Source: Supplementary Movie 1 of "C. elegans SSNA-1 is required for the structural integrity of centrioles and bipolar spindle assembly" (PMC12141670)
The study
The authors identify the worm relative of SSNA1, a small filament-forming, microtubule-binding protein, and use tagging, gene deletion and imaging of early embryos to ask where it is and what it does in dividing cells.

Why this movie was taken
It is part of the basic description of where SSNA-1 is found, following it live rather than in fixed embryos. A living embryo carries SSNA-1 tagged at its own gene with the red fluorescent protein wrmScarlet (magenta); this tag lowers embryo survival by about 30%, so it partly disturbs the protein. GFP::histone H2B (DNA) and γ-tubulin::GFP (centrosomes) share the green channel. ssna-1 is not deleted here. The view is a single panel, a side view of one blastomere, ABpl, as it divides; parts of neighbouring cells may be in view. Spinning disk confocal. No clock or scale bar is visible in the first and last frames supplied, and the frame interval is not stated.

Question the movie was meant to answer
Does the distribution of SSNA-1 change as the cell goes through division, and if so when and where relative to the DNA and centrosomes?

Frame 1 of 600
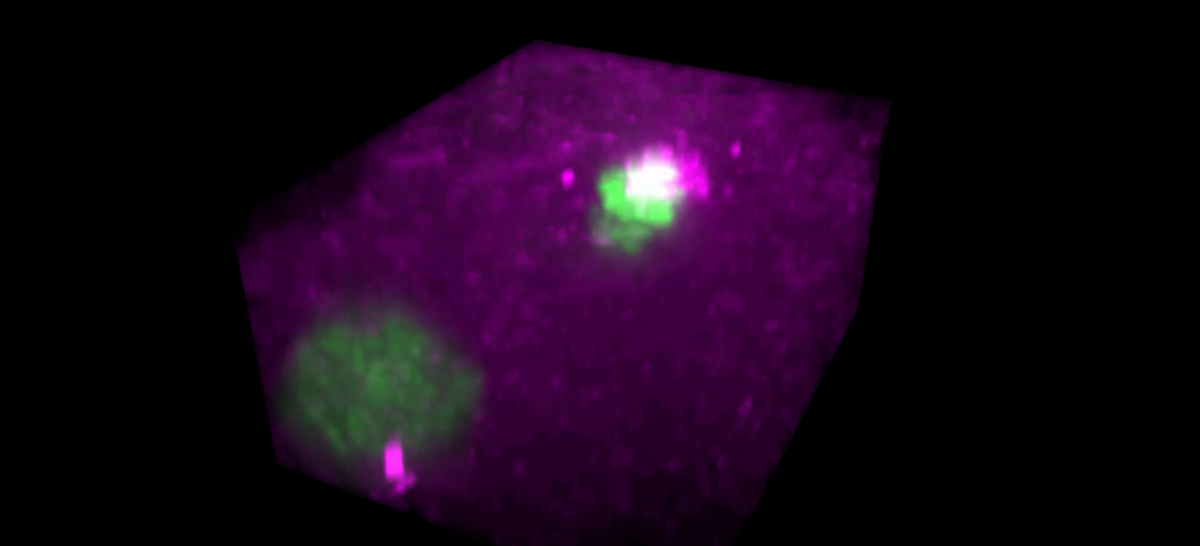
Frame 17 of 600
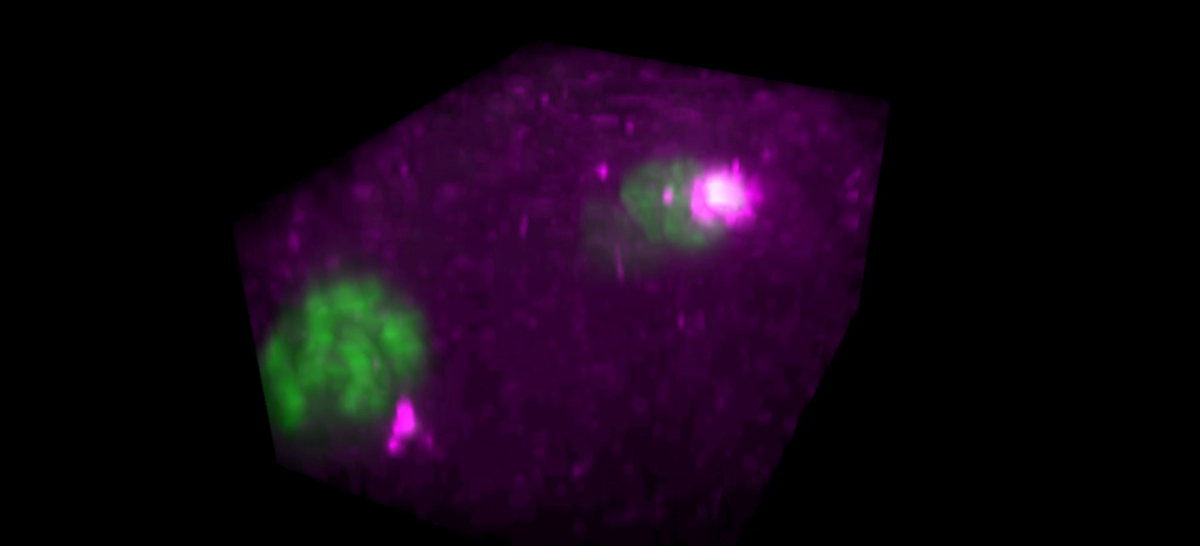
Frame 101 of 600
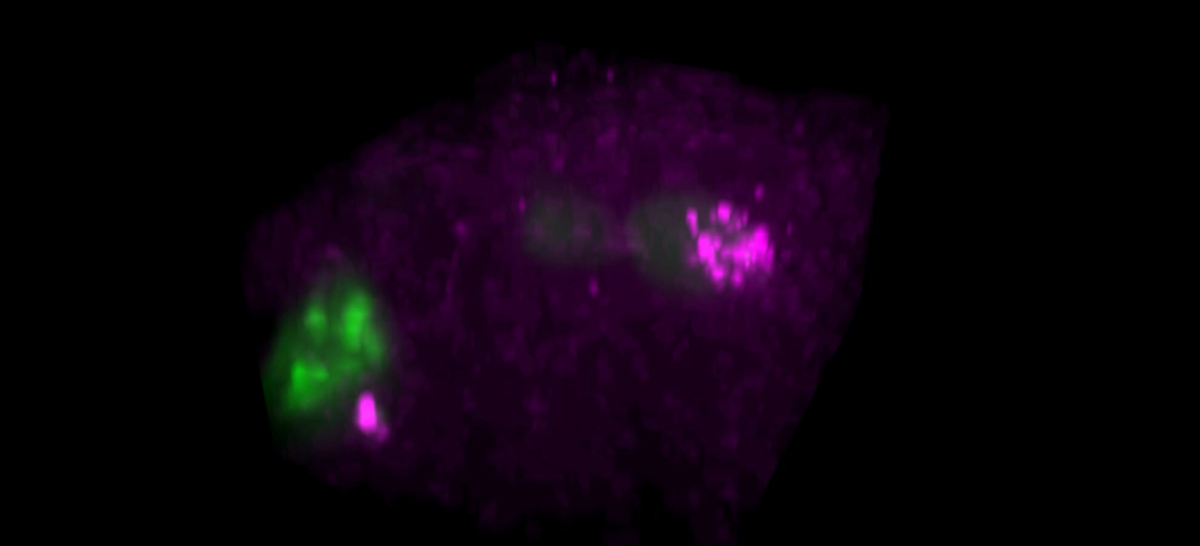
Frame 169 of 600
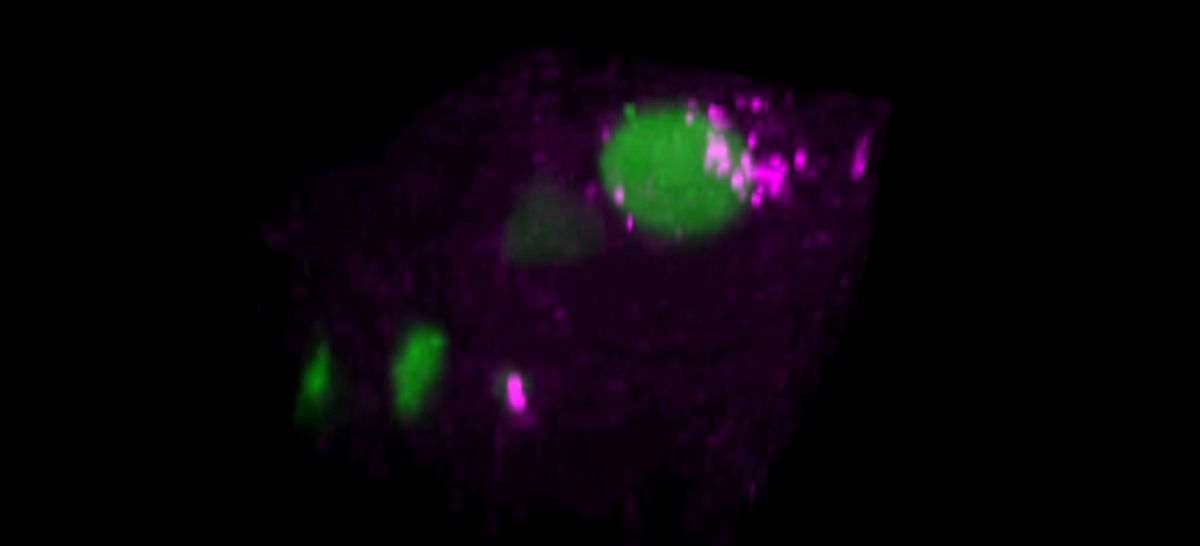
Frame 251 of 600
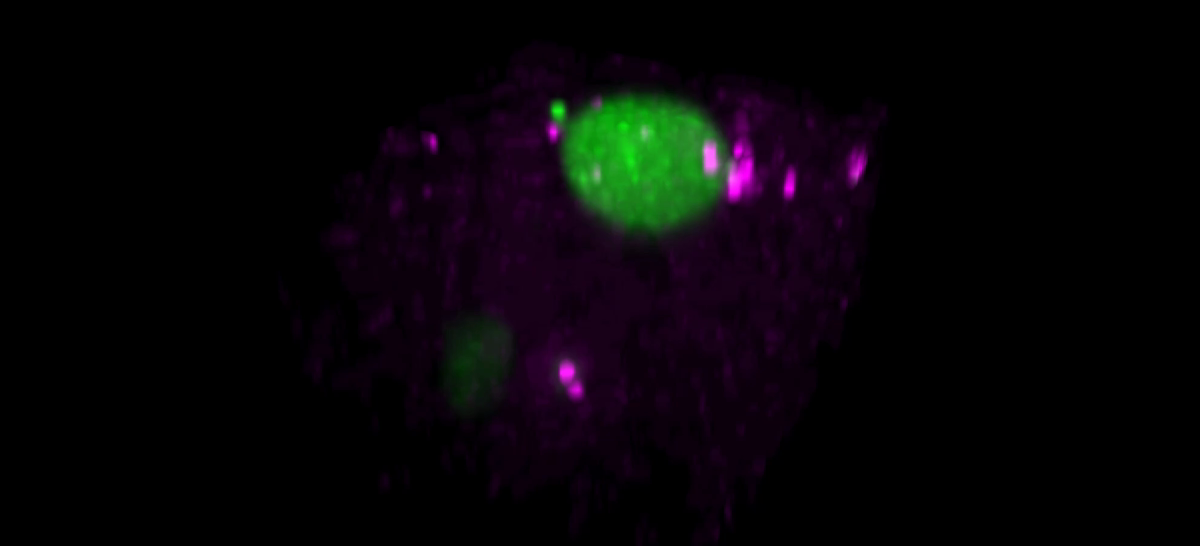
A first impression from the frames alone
SSNA-1 pieces outlast the γ-tubulin core and then spread across the nucleus while the centrosomes separate. Seen: the γ-tubulin core fades to specks while SSNA-1 stays as bright puncta. By frame 120 the puncta lie across the nuclear face, and by 154 they form an arc or row over it as a small γ-tubulin spot appears away from the main group. Established: worm matrix ruptures into packets at mitotic exit, and centrosomes then separate around the nucleus. Inference: SSNA-1 pieces may be carried along the nuclear envelope with the separating asters, so scattering would be a partition of reusable material rather than simple release. Depth projection leaves open whether they touch the envelope.

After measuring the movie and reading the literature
SSNA-1 granules scatter over nucleus, then regroup
In the one worm embryo cell filmed, granules of the centrosome protein SSNA-1 scatter over the new nucleus after division and later gather at the two new spindle poles, as the source paper already reports, and the film does not show that the separating centrosomes carry them.

The decisive tests cannot be run here. The movie has no nuclear membrane or microtubule marker, shows one projected view, and samples one cell about once a minute: 17 time points stretched to 600 frames. The one test of carriage available came out against it.

What is seen, in 1 of 1 cell, is mostly what the reader described. As the cell leaves mitosis, the compact gamma-tubulin core breaks down to specks while SSNA-1 granules around it stay bright. The granules then cover more of the nuclear face, 17% rising to 22%, before leaving it entirely by T11, when two clusters sit at the new poles. The rise and fall hold at three thresholds. Two details change. At the peak, the centrosome nearly faces the camera, so viewpoint adds to the spread. A clearly separate gamma-tubulin spot is present from frame 168, not 154.

The proposed cause, granules carried by separating asters and so partitioned, is not supported. Maximum coverage comes two images before clear separation. Near the separated centrosome, SSNA-1 is 1% of the signal at T7 and 12% at T10, no different from other places on the nuclear rim (19th to 75th percentile); it is high only at T11-T12, with 22-33%. This neither proves that granules are left behind nor excludes that a few are carried. Reuse versus replacement is untested: total signal falls threefold from T5 to T12, and its ratio to background rises early, from 5 to 19, so it cannot show a conserved pool (derived). Contact with the envelope is also untested.

The source paper already reports the behaviour. Its movie legend says satellites disperse after PCM breakdown, spread across the nucleus, then accumulate at each pole. Fig. 2E shows this cell, with 40 similar embryos stated. Figs 2B and S1B show similar scatter with another tag and with untagged protein, so the tag is an unlikely cause. PMC6684319 describes matrix packets, pulled out by cortical forces, at the same stage; SSNA-1 granules are distinct from these. Loss of satellites in R18E implies a need for microtubule binding, but not a route of recapture.

One loose end remains. The left pole ends with 0.40-0.60 of the right pole's SSNA-1. This varies with view, pixels clip, and wild-type poles in Fig. S2B look similar, so it is a weak lead from one cell. Overall: an already reported behaviour, with little left as new.

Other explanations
1. Carriage by both separating asters, partitioning reusable pieces (the reader's model). For: SSNA-1 lies 19-22 px from the left centrosome at T8-T10, both poles end with SSNA-1, and the larger cluster stays with the other pole. Against: no enrichment above rim positions at T7-T10, and spread peaks two images before clear separation. About 15% for most granules; a few carried granules are not excluded. 
2. Viewpoint: a cap around the centrosome turns to the camera. For: T5 spot near nuclear centre, modest RMS rise. Against: width in x grows 29 to 47 px, T4-T6. Contributes, about 60%; not the whole. 
3. Old granules dissolve and new ones form at the poles. For: SSNA-1 signal falls 747k (T5) to 231k (T12), and left-pole signal jumps between T10 and T11. Neutral: signal/background is 13-19 from T5-T12, but it rises from 5 to 19 between T1 and T5 (derived), so it is not a constant and cannot show conservation; clipping of the compact cluster confounds the early values. About 35% as a contribution. 
4. Granules are matrix packets: against, the paper finds SSNA-1 distinct from SPD-5 packets. Below 5%. 
5. Tag clumping: against, similar perinuclear scatter with untagged protein by antibody and with the SPOT tag, which keeps full viability (Fig. S1A, B; Fig. 2B). Below 10%. 
6. Noise, compression, drift: peaks far above background in successive volumes. Below 5%.

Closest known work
Nearest: PMC12141670 (source, opened): same movie and observation. Left over: coverage values, timing against gamma-tubulin, and the negative rim comparison, from one cell. 
PMC11722412 (preprint, passages opened): same statements. 
PMC6684319 (opened): nearest independent paper; in ABp of the 4-cell embryo SPD-5 and gamma-tubulin complex rupture from 6 min after envelope breakdown into packets, dependent on cortical pulling, and packets are then disassembled. Same stage and event; different proteins, and SSNA-1 granules are distinct from packets and persist. 
PMC12350680 (passages opened): satellites diminished in R18E; no live dispersal in passages read. 
PMC12599939 (passages opened): SAS-1 with SSNA-1; no satellite dispersal in passages read. 
Search results only, not opened: PMC5829501, PMC7147112 (PCM disassembly), PMC10627822 (dynein-dependent centrosome spacing), PMC3595297 (cell-cycle change of human FOP satellites).

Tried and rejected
My first draft said the moving centrosome left nearly bare of SSNA-1 and that a few granules accompany it; the rim comparison shows neither is above chance at T7-T10, so both are withdrawn. I also read a steady signal/background ratio as hinting at a conserved pool; it rises from 5 to 19 over T1-T5 (derived), so that is withdrawn. Automatic nuclear fits merged sister nuclei at T2-T4 and were replaced by hand-set ellipses. A shell test for envelope contact was not run because projection mixes front and back. RMS at T1-T3 is contaminated by outlying signal, and after T10 measures bipolar separation. Depth attenuation as the cause of the left/right difference looks unlikely because left gamma-tubulin is brighter, but unequal depth or clipping in red is not fully excluded. The neighbouring cell at lower left could not be used as a second case: its cluster leaves view as it fades.

